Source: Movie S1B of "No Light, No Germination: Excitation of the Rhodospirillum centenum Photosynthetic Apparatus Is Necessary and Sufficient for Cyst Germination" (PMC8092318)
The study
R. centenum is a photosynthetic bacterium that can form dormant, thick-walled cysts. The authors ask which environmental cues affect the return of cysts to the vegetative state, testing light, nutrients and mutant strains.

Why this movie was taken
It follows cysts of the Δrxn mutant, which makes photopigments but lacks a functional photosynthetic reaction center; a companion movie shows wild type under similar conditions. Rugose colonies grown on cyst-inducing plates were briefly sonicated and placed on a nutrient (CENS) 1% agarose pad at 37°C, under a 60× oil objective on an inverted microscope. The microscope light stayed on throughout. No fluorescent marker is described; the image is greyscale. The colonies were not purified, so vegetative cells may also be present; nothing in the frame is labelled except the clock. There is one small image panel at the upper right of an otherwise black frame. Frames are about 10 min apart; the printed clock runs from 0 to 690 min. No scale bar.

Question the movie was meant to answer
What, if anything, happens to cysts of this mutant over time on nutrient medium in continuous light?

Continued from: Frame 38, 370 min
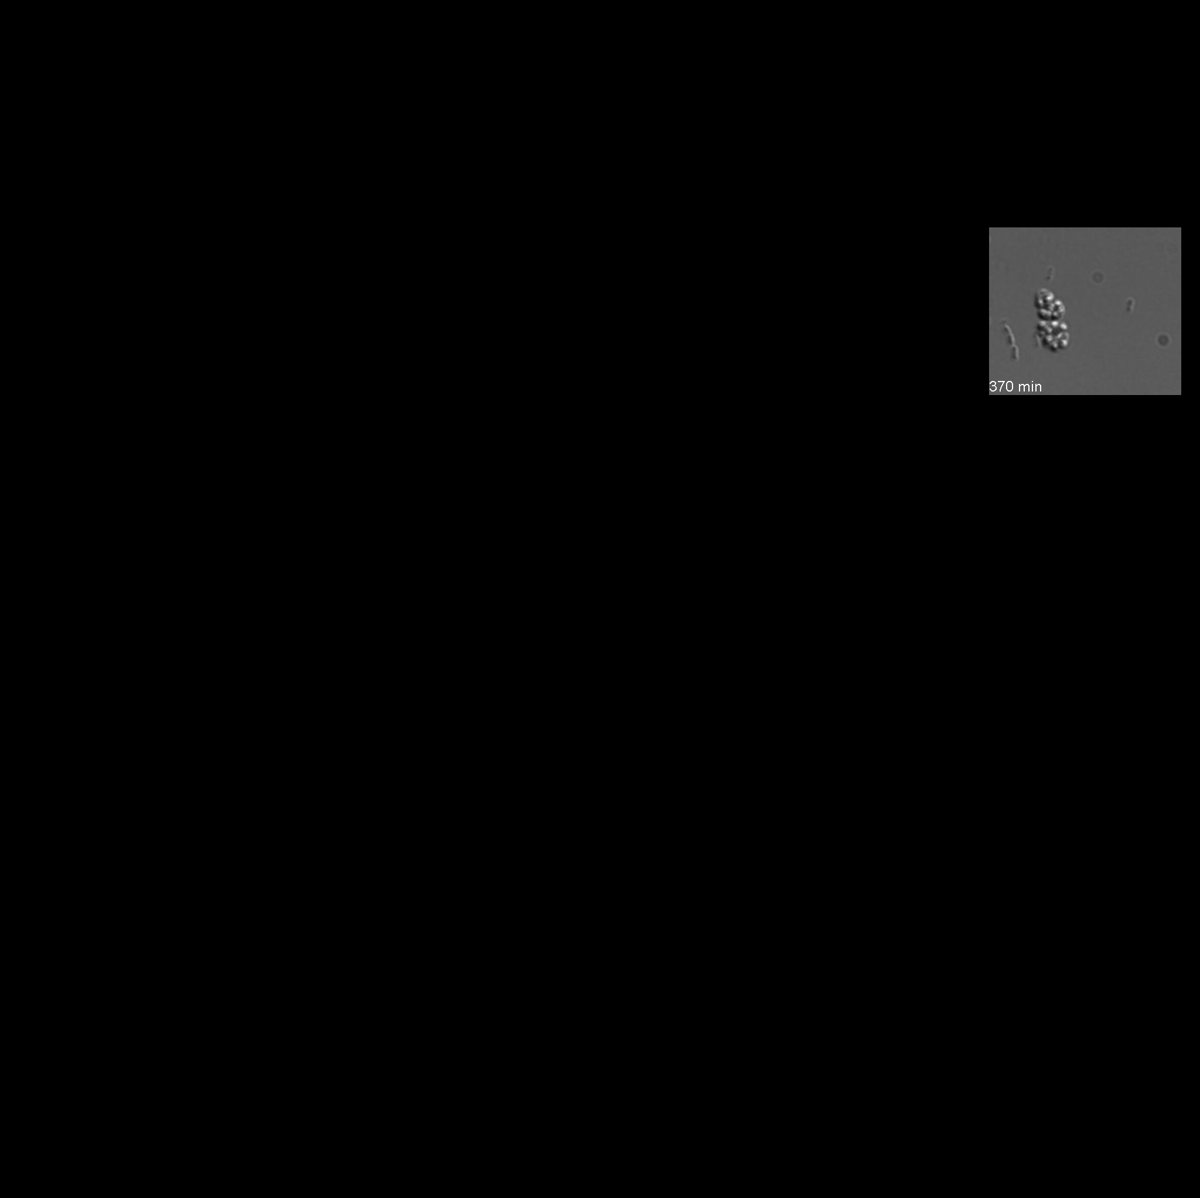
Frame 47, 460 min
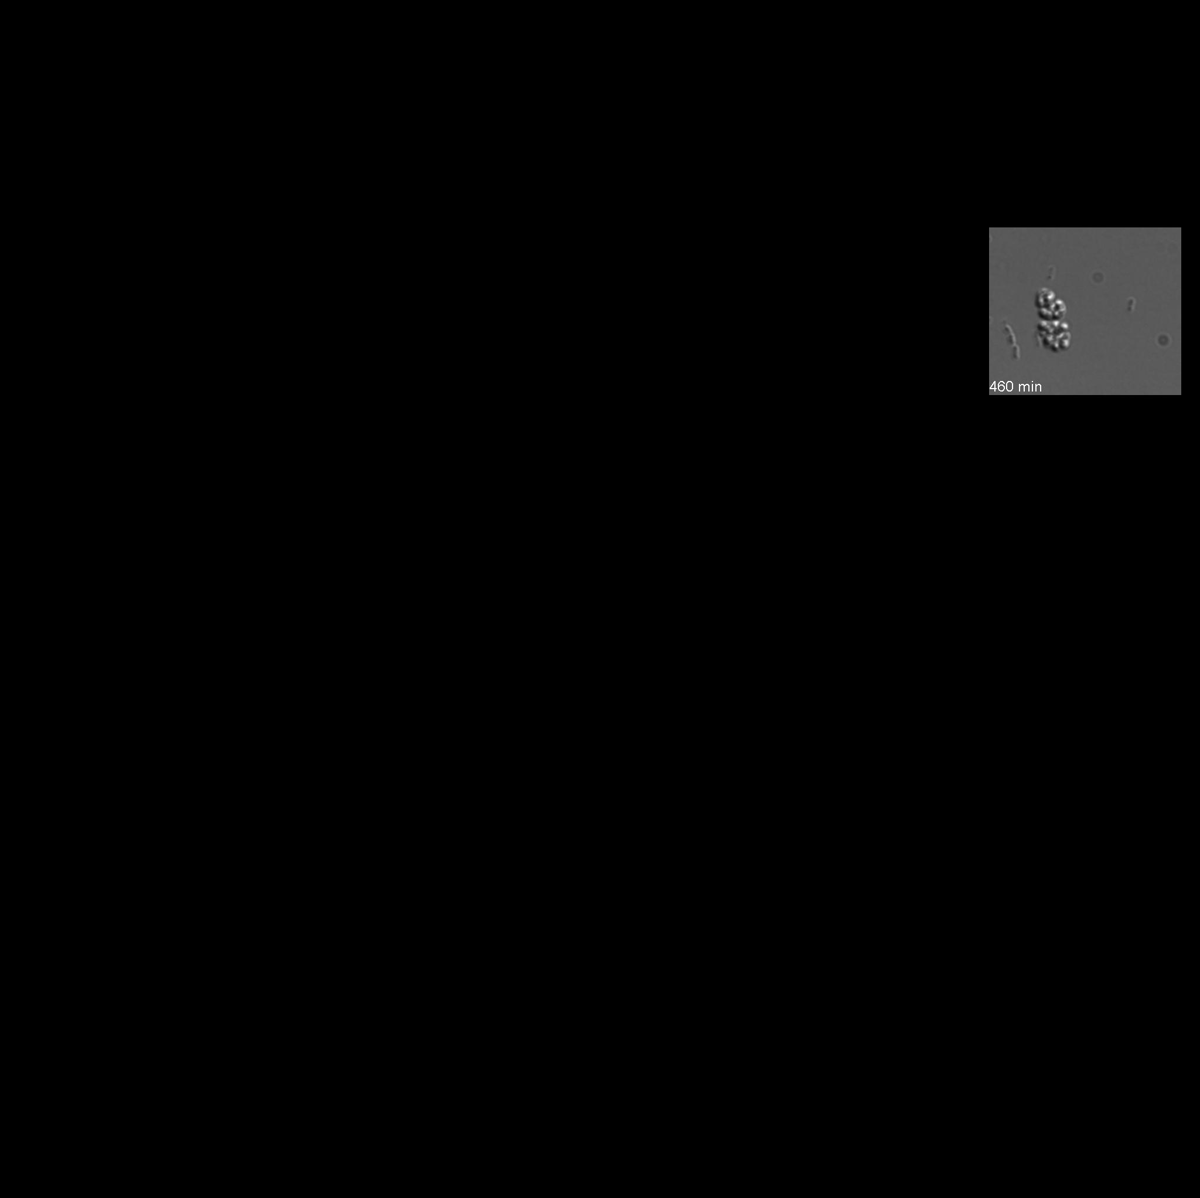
The cysts remain closed and keep swelling slowly. From 370 to 460 min their combined area grows by about another 6%, to roughly 30% above the start, while the free rods keep their lengths and mutual distances. In the upper cluster the end cell looks more ring-like and its neighbours are better separated, so the cells are probably rounding up, taking in water or shifting inside a loosening coat. The isolated rod keeps its contrast, so focus is unlikely to explain a change this steady, although the long pair looks a little fainter.

Passive hydration or weak respiration could support this. Both clusters stay refractile, so reserves are not visibly depleted, and no cell elongates or emerges. Wild-type cysts in the companion movie already have rods leaving the cluster by this time, so the mutant is now behind at the step of opening rather than at the step of swelling.

The rods neither lengthen nor divide, and the faint feature at the long pair's pole does not extend, which argues against tip growth. After more than seven and a half hours, outgrowth has not begun here, whether for lack of energy or lack of viability.

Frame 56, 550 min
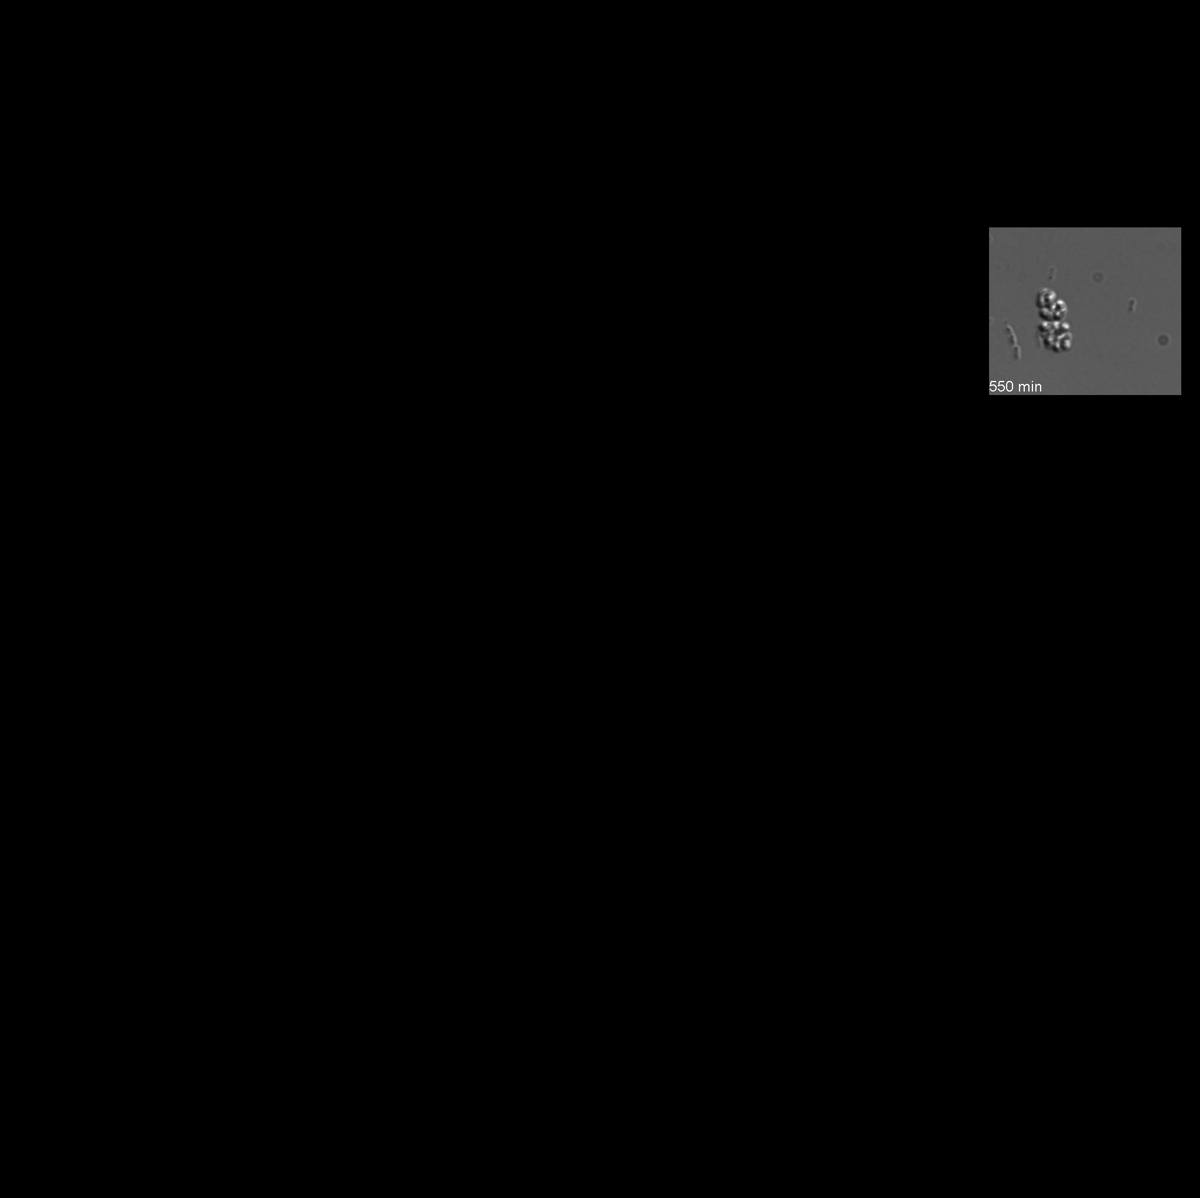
The cysts made no move toward outgrowth between 460 and 550 min, although they are still swelling, now more slowly. Their combined area gains about 3% and is roughly 35% above the start. The change is partly internal: one cell of the upper cluster on the side facing the lower cluster turns smoother and greyer, and bright granules inside its neighbour stand out as separate spots. The isolated rod stays equally sharp, so these are probably real shifts in the cells or their reserves, though depth within a thick cluster could still contribute. The coat holds and no cell emerges.

The rods again keep their lengths, and the faint feature at the long pair's pole has not extended. Nothing has divided in over nine hours. The companion movie makes the rods less informative than they seem: free cells beside the wild-type cysts also fail to grow, although cells from those cysts are multiplying by this time. Idle rods therefore need not mean that the pad is unsuitable.

In the mutant, a stall from lack of light-driven electron transfer fits. Poor oxygen supply would make that lack decisive, because wild-type cells in light do not need respiration. Lost viability of these particular cysts also remains possible.

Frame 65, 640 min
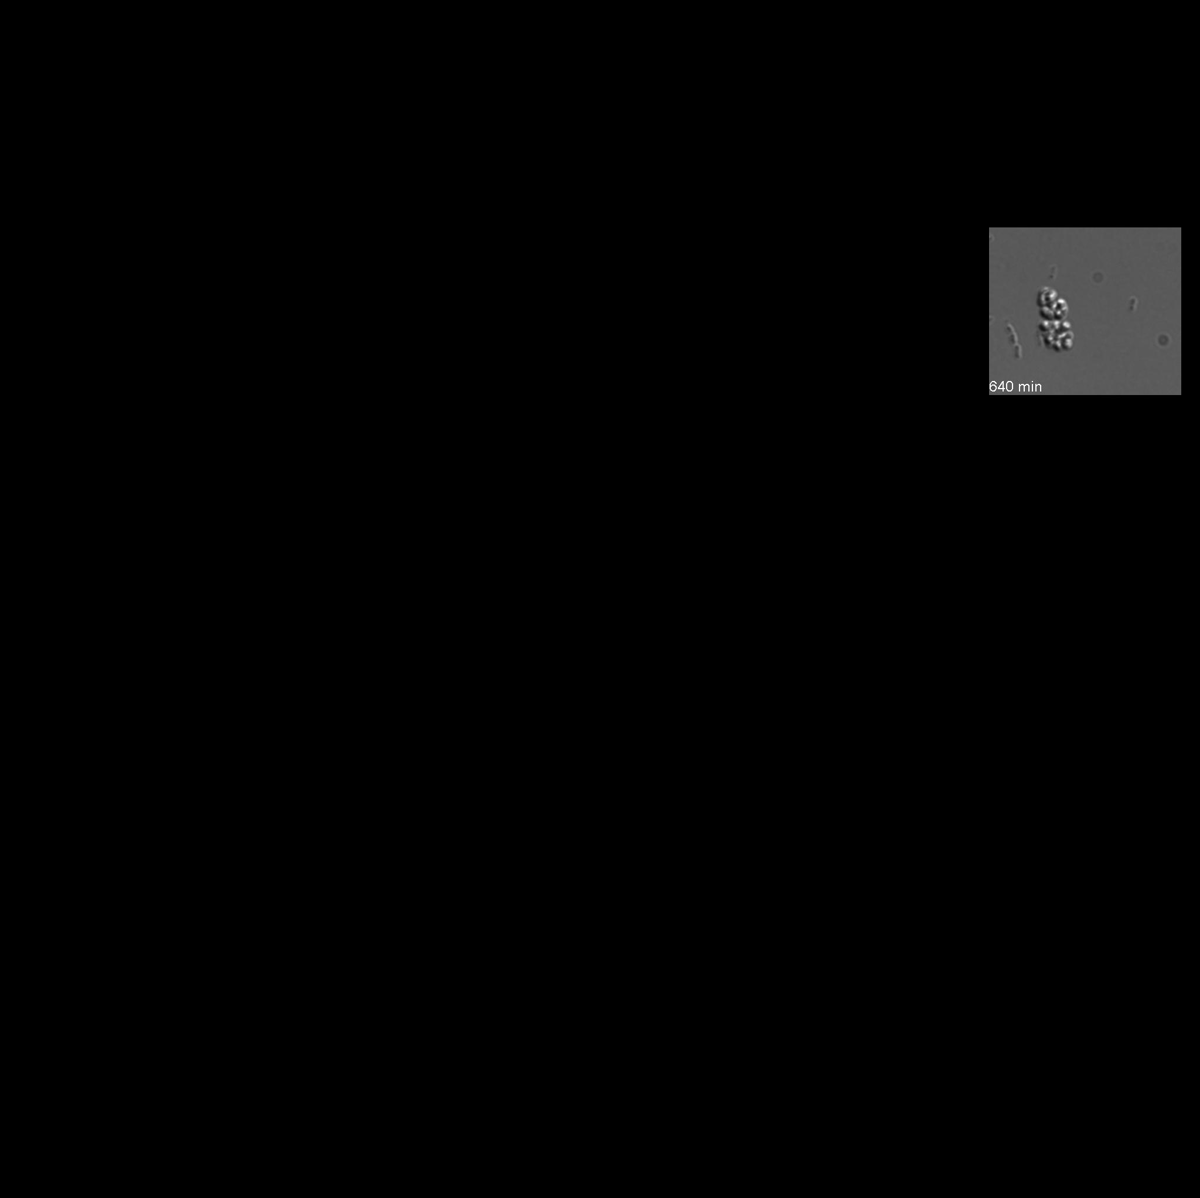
The cysts are still closed at 640 min, and their swelling is nearly finished. Their combined area gains only about 2% from 550 min, leaving it somewhat over a third larger than at the start. The lobes and granules now hold almost the same arrangement through the interval. The cyst cells have apparently approached the limit of water uptake or of coat loosening without breaking out.

The thin rod along the flank of the lower cluster, present from the first frame, neither lengthens nor moves away. It is therefore a vegetative cell resting against the cyst rather than one emerging from it. The free rods do not grow or divide either, and the long pair stays joined.

The clusters remain refractile after more than ten hours in nutrients and light. Without a reaction center they may lack the energy to go from swelling to outgrowth. Poor oxygen supply, light damage or lost viability remain possible; pigment that absorbs light but has no reaction center to pass the energy to might make such damage worse, which is only a guess.

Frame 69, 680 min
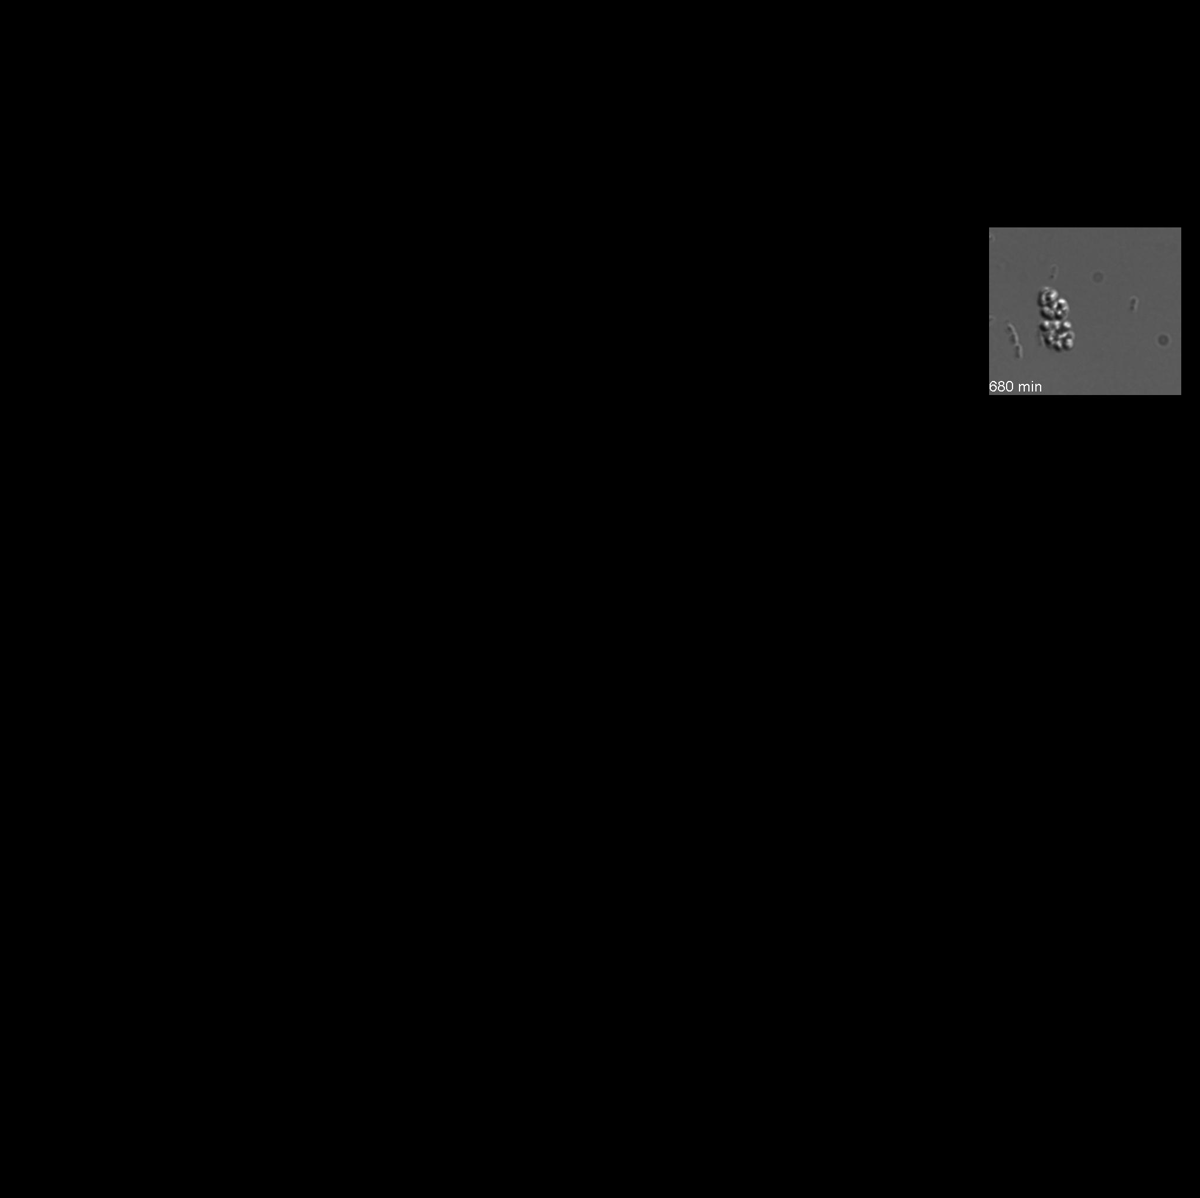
The cysts are still closed at 680 min, and they have stopped changing. Every lobe and refractile granule in both clusters keeps its place relative to its neighbours, and the clusters and rods shift together by the same tiny amount, so this is sample drift. Neither cluster broadens measurably further. The slow swelling that enlarged them by over a third in area has therefore levelled off without any cell elongating or breaking the coat.

The thin rod along the lower cluster's flank stays put and does not lengthen. The free rods remain undivided.

Over more than eleven hours, nutrients and continuous light have produced swelling but no visible outgrowth in these two clusters. That is what one would expect if escape here depends on reaction-center electron transfer, with pigment alone unable to supply energy. But with only two clusters and no growing cell of this strain in view, this movie alone cannot exclude too little oxygen, light damage or death.

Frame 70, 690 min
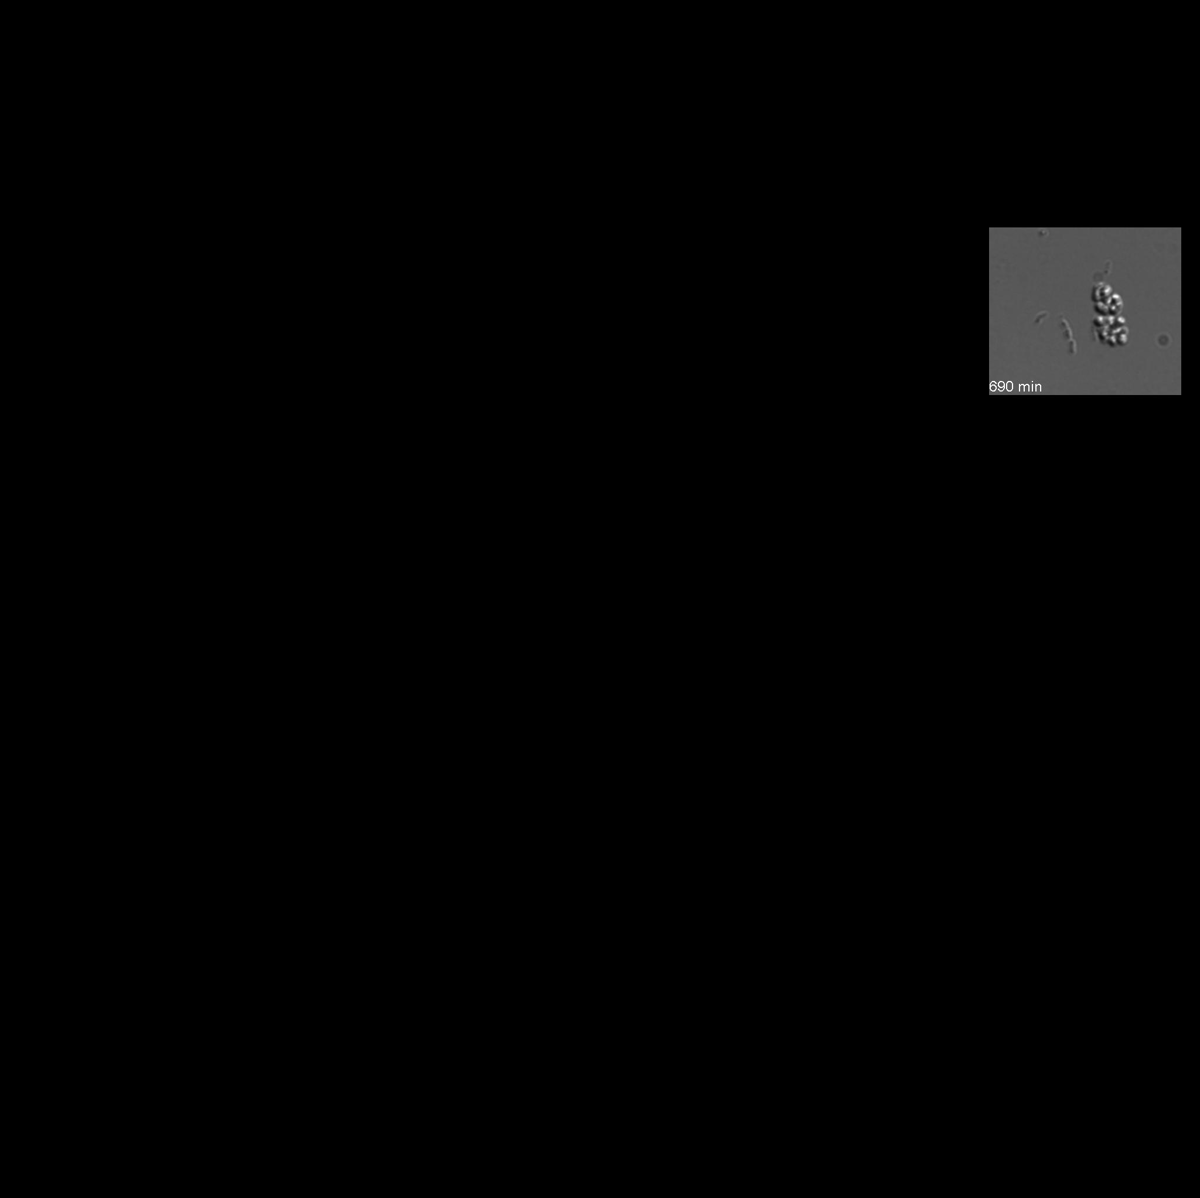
The cysts end the movie swollen but unopened, and the large displacement at 690 min is not biological. Both clusters, the long rod pair and the faint rod beyond the upper cluster all shift together by the same distance and direction, keeping their mutual spacing, so the stage or pad moved and no cell swam. The curved rod now beside the long pair is not a daughter cell: its tip already showed at the field edge at 680 min. The isolated rod on the other side has left the view in the same way.

Within the clusters, every lobe and refractile granule is as it was ten minutes earlier, so the cyst cells show no further swelling, loss of reserves or escape. The long pair remains joined and the same length.

After 11.5 hours, nutrients and continuous light have not brought these Δrxn cysts to outgrowth, about five hours after wild-type cells began to leave their cysts in the companion movie. This fits a need for energy from reaction-center electron transfer, which pigment alone cannot supply. The idle rods add little, since free cells beside the wild-type cysts did not grow either. Low oxygen, light damage or death remain possible without replicate clusters and a viability test.

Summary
*R. centenum* cysts are coated clusters of dormant cells holding carbon reserves. Wild-type cysts are known to swell slightly, shift within the coat, then release cells in pairs after about 5.5 h (PMC7117780). Here neither Δrxn cluster reached outgrowth in 690 min, but both swelled slowly. Their combined area rises about 15% by 190 min, 25% by 370 min and 35% by 550 min, then levels off near 38% by 680 min. The lower cluster widens by roughly a quarter and the upper by about 15%, and their tightly packed lobes become separate, rounded bodies. The rods' lengths and spacing stay constant, so drift or magnification cannot explain this; an isolated rod stays equally sharp after 190 min, so focus can explain only part of the early change. Slow hydration, coat loosening or early germination could cause it; flattening under the pad is possible. The rods never visibly grow or divide, and the jump at 690 min is sample movement.

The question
These cysts slowly expand and their cells become more distinct, but no rod emerges, elongates or divides by 690 min. The 0, 190, 370 and 640 min frames show the expansion; 640 and 690 min show it ending without outgrowth. In the companion movie, a wild-type cluster under similar conditions also swells, releases its first cells at about 375-385 min, and forms a spreading microcolony. The mutant is therefore seen to differ at opening and outgrowth, not clearly at swelling. The movie answers partly: it shows no completed revival of these two clusters on nutrients in continuous light, but not why they stopped short. Lack of reaction-center electron transfer fits, especially if oxygen under the pad is low, so that respiration cannot replace it. Light damage or death would look the same. Two clusters here and one wild-type cluster, under different optics, limit the conclusion.

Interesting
1. The cysts swell without outgrowth. Hydration or coat loosening may need less energy than elongation, so the mutant might stall between them. The wild-type cluster gains about 16-18% in each dimension before opening, much like the mutant, although its bright halo makes that figure rough. I am confident of the expansion, unsure of its cause. Compare live and heat-killed Δrxn cysts with wild type in light and dark, using focal stacks and a membrane-potential dye.

2. Some cells change texture: in the upper cluster, one lower cell looks smoother and greyer by 550 min, and the end cell more ring-like. Reserves may be shrinking or moving, but depth within the cluster could do this; confidence is low. A polyhydroxybutyrate stain with focal stacks would test it.

3. The rods stay the same length, including the one beside the lower cluster, which was already there at 0 min and so did not emerge later. Free cells beside the wild-type cysts also stay idle for at least 12 h while cells from the cysts multiply. Idle rods thus do not show that the pad is unsuitable; in both movies they may be dead or damaged by starvation or sonication. Test with fresh Δrxn vegetative cells, varied oxygen and viability staining.

